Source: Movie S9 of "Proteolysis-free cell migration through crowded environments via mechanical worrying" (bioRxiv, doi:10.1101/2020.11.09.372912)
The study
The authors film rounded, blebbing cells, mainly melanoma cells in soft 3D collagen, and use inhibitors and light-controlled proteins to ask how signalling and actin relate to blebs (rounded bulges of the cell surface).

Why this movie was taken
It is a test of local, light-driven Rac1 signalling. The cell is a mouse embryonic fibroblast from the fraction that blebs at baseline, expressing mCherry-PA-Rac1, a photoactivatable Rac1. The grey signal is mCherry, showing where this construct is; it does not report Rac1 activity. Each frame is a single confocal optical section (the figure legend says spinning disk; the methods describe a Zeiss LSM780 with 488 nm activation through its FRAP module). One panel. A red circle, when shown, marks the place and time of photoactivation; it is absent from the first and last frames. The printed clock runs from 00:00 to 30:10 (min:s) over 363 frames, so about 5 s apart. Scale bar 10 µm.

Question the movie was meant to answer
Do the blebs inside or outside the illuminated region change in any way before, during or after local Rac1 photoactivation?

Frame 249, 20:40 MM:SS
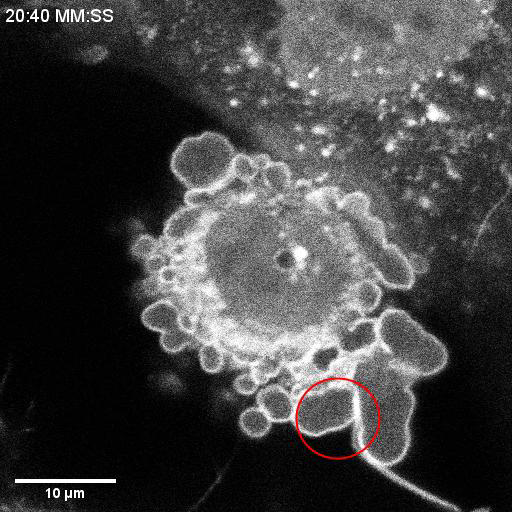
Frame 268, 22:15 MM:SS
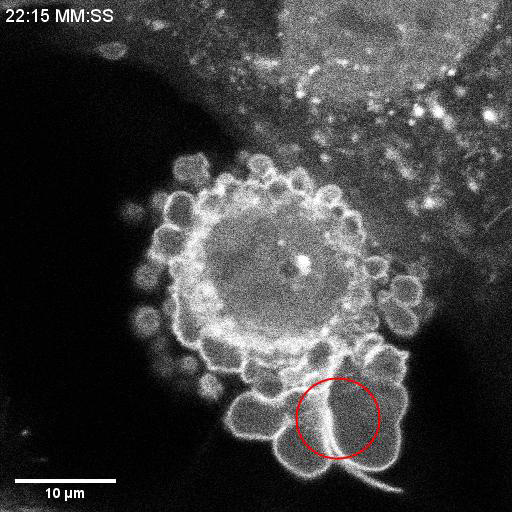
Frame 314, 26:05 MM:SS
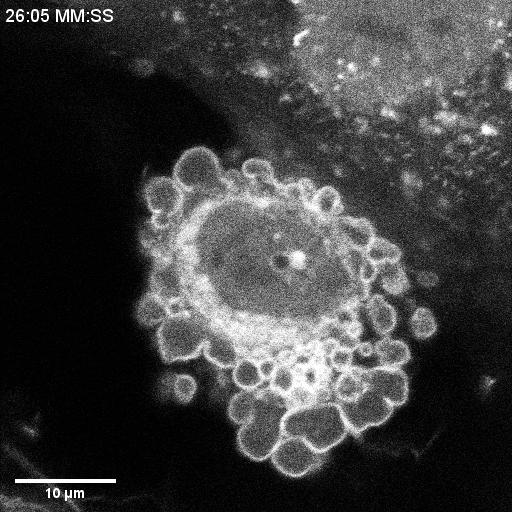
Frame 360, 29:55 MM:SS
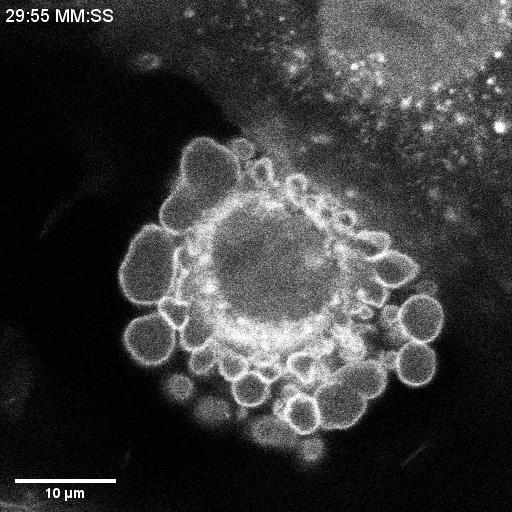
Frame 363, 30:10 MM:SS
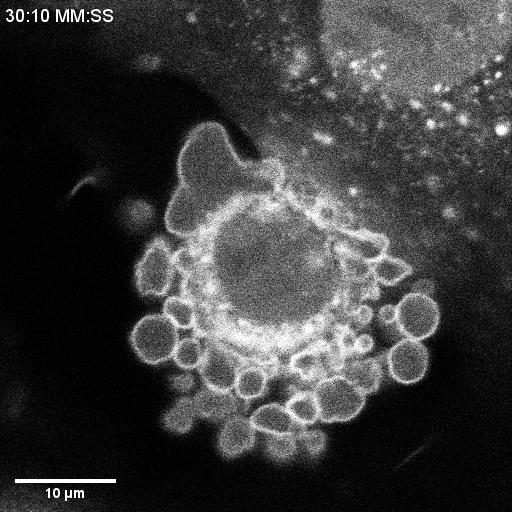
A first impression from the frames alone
A foam of small, brightly outlined compartments fills the neck after light-off, giving a two-tier edge not seen at baseline. Seen: by 25:35-26:40 many small bright rings pack the space between the body and larger outer lobes. They remain until about 29:15 and thin by 29:55. Baseline small blebs formed a rim, not a thick foam beneath larger blebs. Some ring interiors look darker than ordinary bleb lumens, though blur limits this. Inference: three explanations differ sharply. Excess membrane from the chamber may crumple as cortex reassembles, many small blebs may restart from a recovering base, or the rings may enclose medium as macropinosome-like vacuoles, a process Rac1 is known to promote. The background does not predict this architecture.

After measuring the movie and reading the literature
Small-bleb cluster where Rac1 light was switched off
In the one cell filmed, a tight cluster of small, bright-rimmed compartments filled the base of a former giant bleb after the light went off, but they were no more numerous than small blebs at unlit edges before the light and lasted about as long as ordinary blebs.

Limits first: this is one light-off in one cell, in one optical section without an actin, fluid or surface dye, and no second PA-Rac1 movie exists. Nothing here can prove cause or mechanism.

When the fibroblast's edge was lit to activate Rac1, it swelled into a giant multi-lobed bleb. After light-off, small bright-rimmed circles crowd the gap between body and remaining lobes. That is seen: small rings in this sector rise from 0.8 to 3.8 per frame, and brightness from 0.81 to 1.28 of perinuclear level.

Two parts of the claim weaken. It is new for this edge, not for this cell: unlit edges before activation reach 2.9 small rings per frame against 3.0 here, with the two-tier arrangement in up to 46% of frames against 58%, and no fewer membrane layers. Brightness does exceed the other lower edges (1.10 or less), though not the upper left edge (1.27). And light-off is a splice: the picture changes as much as over many frames, so perhaps 0.5-2 minutes are missing. A bright collar with small rings was already present during light.

What are the rings? In equal geometry they last 30 s, like unlit blebs (30-35 s), and most shrink (71% vs 59% at baseline). But only 3 of 14 grow, against 48% of 92 at baseline; a tighter box gave no difference. So shrinking chamber lobes, which are directly visible, matter as much as restarting blebs or more, and the split is undecided. None of 113 interiors is darker than the large-bleb range, although 12 lie in a dark tail where 6 are expected. Some dark entries look like gaps between blebs, and a blur model cannot assign the smallest rings. Medium-filled macropinosomes are disfavoured, not excluded; they are a fair suspicion because in macrophages PA-Rac1 cups close on light-off (PMC8203412).

I commit to a crowded view of small blebs and shrinking lobes as bleb size reverts (about 75%), with crumpled membrane a likely contributor to the brightness. Cortical recovery is inferred.

The source paper states that PA-Rac1 reversibly controls bleb size and shows this cell before, during and after (Fig. 4I); small rings under larger blebs are already in its 'before' panel. The dense cluster is neither described nor plotted. What remains new is a descriptive detail of a known reversal, of low interest.

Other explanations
(1) Excess membrane crumpling as the chamber collapses, about 14% as the main cause, and a likely contributor. For: bright collar already at the neck during light, local brightness rise, few growing tracks (3/14). Against: many rings are round and turn over in about 30 s. Brightness could also be overlapping walls or out-of-plane blebs. Untested: surface dye, 3D.
(2) Medium-filled macropinosome-like vacuoles, about 8% for a substantial share. For: PA-Rac1 macropinosomes close on light-off in macrophages; excess dark tail (12/113). Against: 0/113 rings darker than the large-bleb range. In a blur model a 0.8 um radius vacuole of medium reads 18-43 (89 for the broadest blur), cytosol 94-139; at 0.6 um 61-155 against 121-178, so the smallest cannot be assigned. Weakness of the lumen test: some of the darkest foam entries (64-84, near x 354 y 365 in frames 304-306 and x 279 y 381 in 307-308) look by eye like gaps between blebs, so small medium spaces can read nearly like cytosol. The detector also dropped spaces with a minimum under 20-25. The medium-pocket control (median 24) was selected to be dark and has weaker rims. Untested: dextran.
(3) Changed section plane, about 3%: no lateral shift or loss of sharpness at the seam; axial shift untested.

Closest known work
Nearest opened: the source preprint 10.1101/2020.11.09.372912: same cell, reversible bleb size. What is left as new: only the description of a minutes-long bright small-compartment cluster at the neck in one cell.
PMC8203412 (opened): PA-Rac1 in RAW264 macrophages; cups stall in light, and on light-off about 30% close into macropinosomes and the rest shrink. Same tool and light-off step; differs in cell type, ruffle origin and phase-bright vacuoles.
PMC13213987 (opened): sub-bleb invaginations, folded membrane at the bleb base during expansion, dispersing on retraction, sometimes fragmenting into vesicles. Same: membrane signal at the base during expansion. Differs: here it strengthens after light-off, with round rings.
PMC4632591 (abstract only): model of bleb retraction by cortex reformation and membrane shrinkage.
PMC3737501 (not in the open collection): earlier PA-Rac1 on/off macropinocytosis study.

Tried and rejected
Densest-disk count shows no rise after light-off, but it also misses the visible cluster, so it is weak. Layers per ray rose locally (1.36 to 2.44) but not above other edges. A first sector comparison made the two-tier edge look near-unique (67% vs 21% or less in other sectors); scanning sectors and windows removed that. A first track comparison used unequal boxes; with equal geometry lifetimes still match but growth does not, so 'blebs restart' was narrowed. Raw lumen comparison with baseline misleads because large-bleb lumens fell from 105 to 84. Saturation (about 0.6% of pixels, falling) does not explain the cluster. Movie 6 rejected as a repeat. Searches found no direct report.

